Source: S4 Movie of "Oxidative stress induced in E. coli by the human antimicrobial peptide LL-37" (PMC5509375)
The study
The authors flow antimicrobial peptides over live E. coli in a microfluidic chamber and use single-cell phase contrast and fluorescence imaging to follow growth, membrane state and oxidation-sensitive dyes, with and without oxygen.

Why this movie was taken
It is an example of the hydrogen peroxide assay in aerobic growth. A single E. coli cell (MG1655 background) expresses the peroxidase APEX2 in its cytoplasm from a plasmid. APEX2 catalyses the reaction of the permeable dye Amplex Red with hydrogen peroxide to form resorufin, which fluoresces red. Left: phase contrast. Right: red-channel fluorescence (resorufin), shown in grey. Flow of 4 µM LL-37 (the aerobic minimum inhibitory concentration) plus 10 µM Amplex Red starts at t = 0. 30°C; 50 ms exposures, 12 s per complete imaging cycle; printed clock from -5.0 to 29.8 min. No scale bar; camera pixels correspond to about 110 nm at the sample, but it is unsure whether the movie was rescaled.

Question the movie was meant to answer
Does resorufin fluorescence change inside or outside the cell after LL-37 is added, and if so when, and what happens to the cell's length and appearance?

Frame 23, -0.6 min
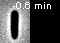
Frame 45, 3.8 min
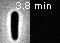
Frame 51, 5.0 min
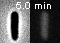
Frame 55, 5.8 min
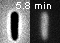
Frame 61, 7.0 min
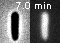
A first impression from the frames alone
The rod shrinks fast, then springs back just as resorufin first appears inside. Seen: the rod loses about 8% of its length between 3.4 and 4.4 min, starts to reswell at 4.6 min and regains most of it by 4.8 min, the frame in which resorufin first outlines the cell. Inference: the cell first loses water or is tightened by peptide in its envelope. A sudden inner-membrane breach then lets solutes and water back in, and the same event starts dye oxidation. The reversal shows the first shrinkage was largely elastic, not loss of wall material. Phase contrast mainly reports cytoplasm, so wall contraction and plasmolysis-like retraction are not separated. The background does not predict a reversal.

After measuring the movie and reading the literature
Poisoned bacterium shrinks, then rebounds as its membrane breaks
In one E. coli cell attacked by the human peptide LL-37, about a minute of shrinkage reversed within 12-24 seconds, just before a dye signal linked to opening of the inner membrane; one other filmed cell showed a smaller version one frame before direct dye entry, and a third showed a weak one.

Limits first. The observation rests on one cell per movie: clear in 2 of 3 cells with phase contrast, weak in the third, and tied to direct membrane-dye entry in only one. The mechanism was not tested; osmolarity changes, a voltage dye and a labelled outer membrane are needed.

When LL-37 attacks E. coli, growth stops, the outer membrane fails, and later the cytoplasmic membrane opens. The source paper describes cell length through these steps as loss: moderate shrinkage, then additional shrinkage. The first reader saw a reversal, and it is real.

In the main movie the rod is steady at 29.1 pixels until 3.4 min, falls over five frames to 26.8, and returns to 28.3 in two frames. Width follows, 7.0 to 6.7 to about 6.95, and both poles move in and out. This is by far the largest joint length-and-width increase in the movie. Resorufin is absent at 4.6 min and clear at 4.8 min, so reswelling leads it by one 12 s frame. About two thirds of the loss returns.

In S1 the cell narrows and shortens slightly to 9.6 min while pale spots appear inside. At 9.8 min it is wider and longer and the spots are gone; Sytox Green is visible at 10.0 min. In S2 a width rebound and clearing of spots come at 11.6 min, but the length gain is within noise, a later width jump is larger, and CellROX had already begun to fall. S3 and S5 have no phase contrast.

The best account is osmotic: solute and water loss first, then entry of medium through the breach into a cytoplasm still packed with macromolecules, then slow loss of contents. Timing is seen; cause is inferred. Wall stiffening, proposed by this laboratory for gradual shrinkage, does not predict a sudden rebound. Against a clean story: S1's background steps by 8 grey levels in the rebound frame; its faint periplasmic GFP also moves in at one pole, so envelope contraction is possible; and a coarse S5 measurement did not reproduce exact Sytox-resorufin coincidence, on which reading the main movie's dye as a breach marker depends.

The paper plots length for the S1 and S2 cells without noting a rebound at the breach and none for this cell. The nearest opened paper, PMC8880245, reports second-hand that under a synthetic copolymer cells shrink and then recover length until the inner membrane opens to GFP. Shrink-then-recover is therefore known in kind; what remains new is the abrupt rebound with LL-37 at dye onset. Key earlier papers could not be read.

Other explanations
1. Focus or stage jump (about 12%). For: S1 background median steps 193 to 185 in the rebound frame and stays. Against: main-movie background, halo and sharpness are steady; there length loses 2.3 px but width 0.3 px, progressively over five frames.
2. Tilting or a lifted pole (about 3%). Against: width dips too and both poles move.
3. Peptidoglycan stiffening by LL-37, the laboratory's account of gradual shrinkage (about 12% as full account). For: shrinkage precedes dye entry; GFP ends move in. Against: gives no reason for sudden re-expansion.
4. Brief osmotic recovery or reseal by the cell rather than a breach (about 13%). For: main movie has no membrane dye. Against: Sytox follows within 12 s in S1; growth never resumes in the main movie.
5. Something else or chance timing (about 5%). For: one clear membrane-dye pairing only.
Compatible addition: outer-membrane loss may drive the fast shrinkage; in S1 a second GFP drop at about 8.4-9.2 min accompanies it. Not testable in the main movie.

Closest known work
Nearest opened: PMC8880245 (AvBD103b, passages). It says that with the copolymer MM63:CHx37 E. coli shrinks in the first seconds and length then recovers until the CM is permeabilized to GFP; melittin gives shrinkage, periplasmic bubbles under 24 s and re-sealing; for LL-37 it lists only shrinkage with outer-membrane loss. Same: shrink then recover before or at CM opening. Different: the agent, and recovery lasting until GFP passage rather than a 12-24 s rebound next to dye onset.
PMC5509375 (source, opened): same shrinkage and dye timing; reports further shrinkage, not re-expansion, at the breach.
PMC6338858 (same laboratory, LL-37, passages): gradual shrinkage put down to peptidoglycan stiffening, then Sytox Orange entry; no rebound in the passages read; its figure not viewed.
PMC4570785 (abstract only): defensin and severe plasmolysis, no dynamics.
Left as new: an abrupt rebound with LL-37 in the frame before dye onset (2 cells clear, 1 weak). The original copolymer, melittin and 2011 LL-37 papers did not appear in the searches and were not read.

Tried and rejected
Drift: rejected, poles move oppositely. Edge threshold: same course for several. Display rescaling: main background 159-162 through the event. Focus: unlikely in the main movie, not excluded as a contributor in S1. Length collapse after 26 min and early spikes in checks were measurement failures (pale interior; printed clock), corrected in a check. Scripts in checks failed and gave no result. S3: clipped CellROX extent steps 36.2 to 37.7 px at 20.8 min, one 6 s frame before Sytox Orange rises, but at one end only and in a clipped display, so not counted. S5: no length information, and no exact dye coincidence with a coarse mask. S1 GFP versus phase ends: too faint to separate wall contraction from plasmolysis. Eight searches found no LL-37 rebound.

